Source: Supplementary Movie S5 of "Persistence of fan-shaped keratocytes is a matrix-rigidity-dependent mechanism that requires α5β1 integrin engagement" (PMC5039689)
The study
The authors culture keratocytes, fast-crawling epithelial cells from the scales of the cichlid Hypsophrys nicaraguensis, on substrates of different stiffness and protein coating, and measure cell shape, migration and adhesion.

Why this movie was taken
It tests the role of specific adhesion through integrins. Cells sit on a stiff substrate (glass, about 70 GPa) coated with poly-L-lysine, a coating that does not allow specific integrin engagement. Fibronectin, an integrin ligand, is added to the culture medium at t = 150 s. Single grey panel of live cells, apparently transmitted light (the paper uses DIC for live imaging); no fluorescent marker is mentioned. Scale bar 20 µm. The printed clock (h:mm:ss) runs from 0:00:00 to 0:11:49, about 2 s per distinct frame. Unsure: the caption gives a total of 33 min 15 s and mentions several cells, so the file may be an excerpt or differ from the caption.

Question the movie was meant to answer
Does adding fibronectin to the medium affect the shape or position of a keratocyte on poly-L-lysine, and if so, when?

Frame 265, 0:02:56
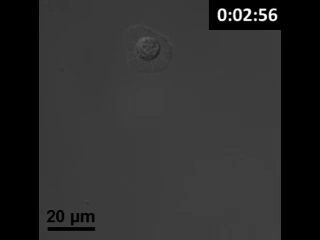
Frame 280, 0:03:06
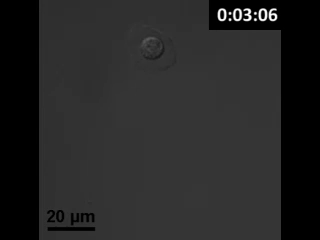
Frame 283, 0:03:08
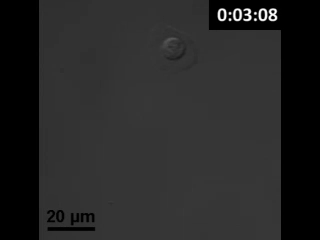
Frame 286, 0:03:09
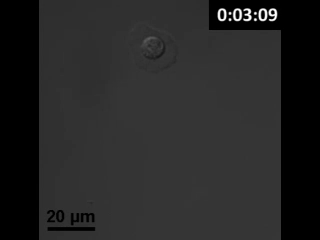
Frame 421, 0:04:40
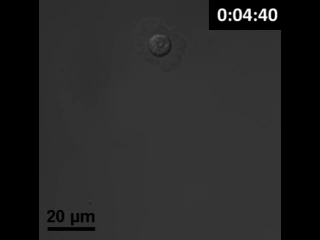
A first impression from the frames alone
The cell becomes nearly circular and almost stops before it polarises. After the handling disturbance the keratocyte does not go straight from weak to strong crawling. Between about 3:09 and 4:10 its lamella becomes an almost even, finely scalloped ring with the body near its centre, and creeping falls below about 1 µm per minute. Only then does the outline become lobed, and movement resumes in a new direction. The first effect of the ligand could therefore be even gripping around the whole edge, which erases the old weak polarity and resets the cell so that it can break symmetry afresh. The notes record the slow phase but do not treat it as a possible step in the response. A caution is that slowing (about 5, then 3 µm per minute) began before fibronectin was due, so the pause may be the end of a spontaneous trend.

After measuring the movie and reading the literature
A brief round, slow phase; cause unresolved
One crawling fish skin cell becomes nearly circular and slow for under a minute before it polarises; slowing began before fibronectin was due, the last rounding came after a disturbance of the dish, and neither fibronectin nor handling can be shown to be the cause.

What cannot be tested comes first: there is no mock-treated movie, no actin flow, only one cell here, and no proof that fibronectin was added in this file. The movie filed as S6, not this one, matches Fig. 4G, with three cells, a blackout from 2:30 to 2:50 and a fitting length.

The round, slow phase is real in this one cell, though shorter and milder than described. It is most circular at about 210-250 s, aspect ratio 1.07-1.10, rounder than any 10 s bin before the disturbance. The outline still drifts at 1.5 µm/min or more; only the body falls below 1 µm/min, for about 40 s. By 270-280 s the cell is lengthening again.

Is it a response? Part of the change came first. Aspect ratio fell from 1.46 to 1.14 by 110 s, and outline speed from 4.9 to 2.6 µm/min, before the stated addition at 150 s and the visible disturbance at 163-189 s. But I must not overstate this. The speed extrapolation depends on window choice, and one choice predicts a faster cell than is seen. Shape had levelled at 1.16 by 100-160 s, so the last rounding step, after the disturbance, is not explained by the trend.

File S6 gives a small, mixed test. Its left cell becomes rounder and smoother after addition (aspect ratio 1.10-1.22 before, 1.03-1.08 after), which goes with the first reader, or with handling. It then stays disc-like for about 12 min. The right cell looks rounder only at 175-187 s, then goes ragged, then lobed by 300 s. The bottom cell is ragged around 300 s and shows a ring late. So 1 of 3 is clearly and lastingly rounder; a sustained ring is not required, and none shows a slowing, because none was creeping.

Fibronectin on the surface is scarce at 250 s in the paper's own adsorption plot, which counts against, without excluding, an early ligand effect. Heading turns progressively rather than being visibly erased.

Round, slow keratocytes and the circle-to-crescent transition are known, and the source paper already has round cells before polarisation. My commitment: an ordinary spontaneous round phase, about 50%; handling or medium exchange, about 30%; an early ligand effect, about 12%; imaging change, about 8%. Mock-treated cells, aligned to the addition, would decide.

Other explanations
1) Handling, flow or medium exchange (about 30%). For: brightness change, stage jolt, area dip and AR rise to about 1.25 at 163-189 s, with the roundest phase following within about a minute; the final rounding is not in the pre-trend. Against: much of the rounding and slowing came earlier. No mock test.
2) Early even grip on fibronectin that resets polarity (about 12%). For: the final rounding follows the presumed addition; in file S6 the left cell goes from AR 1.22 (60-110 s) and 1.10 (110-150 s) to 1.05 (172-190 s), 1.03 (190-230 s) and 1.03-1.08 to 420 s, CV 0.117 and 0.049 to 0.030 and 0.038, and the right cell looks rounder at 175-187 s. Against: little labelled fibronectin is adsorbed at 250 s (Fig. S3c); S6's right cell is ragged by about 200-275 s and lobed by 300 s without a sustained ring; its left cell stays disc-like for some 12 min, and the bottom cell is ragged around 300 s; the heading here turns progressively (66, 24, 13, -49 degrees). The same S6 change is equally expected from handling.
3) Focus, contrast or compression making the edge look smoother (about 8%). For: image quality changes over the disturbance here and over the S6 blackout. Against: eye and segmentation agree for this file.

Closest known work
Nearest: PMC5039689 (source, opened): round stationary cells on PLL that polarise after fibronectin. Same end states; no rounding step after addition. Left as new: only the possible deepening of roundness just after addition, seen here in one cell of unverified condition.
PMC3086868 (opened, passages): keratocytes at low and at high adhesion are slow and round, at intermediate adhesion fast and fan-shaped; cells switch on crossing adhesion borders. No ligand added to the medium.
PMC5206284 (opened, passages; model): states keratocytes are circular when stationary and crescent-shaped when moving, and models bistability. No ligand addition.
PMC5863766 (search abstract only): rear- versus front-driven initiation of migration; not tested here.

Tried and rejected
Texture-threshold outlines were too jagged; replaced by a circular boundary search. The body tracker jumps at 60-140 s and after 340 s, so outline speed is used across the disturbance. My first reading, that the speed trend fully accounts for the pause, rested on one overlapping-window fit and was narrowed after the sensitivity test. My first statement that S6's right cell goes straight from irregular to lobed was narrowed: it is briefly rounder at 175-187 s. Automatic outlines of S6's right and bottom cells fail in both attempts (capped circles, cut edges), so these cells are judged by eye. Left-cell outlines in a check are contaminated by a nearby speck, which a check masks. S7 blob AR (1.22, 1.28, 1.13 around addition; baseline 1.18-1.33) measures compact bodies and is not used, though the fall at 51 min goes slightly below baseline.

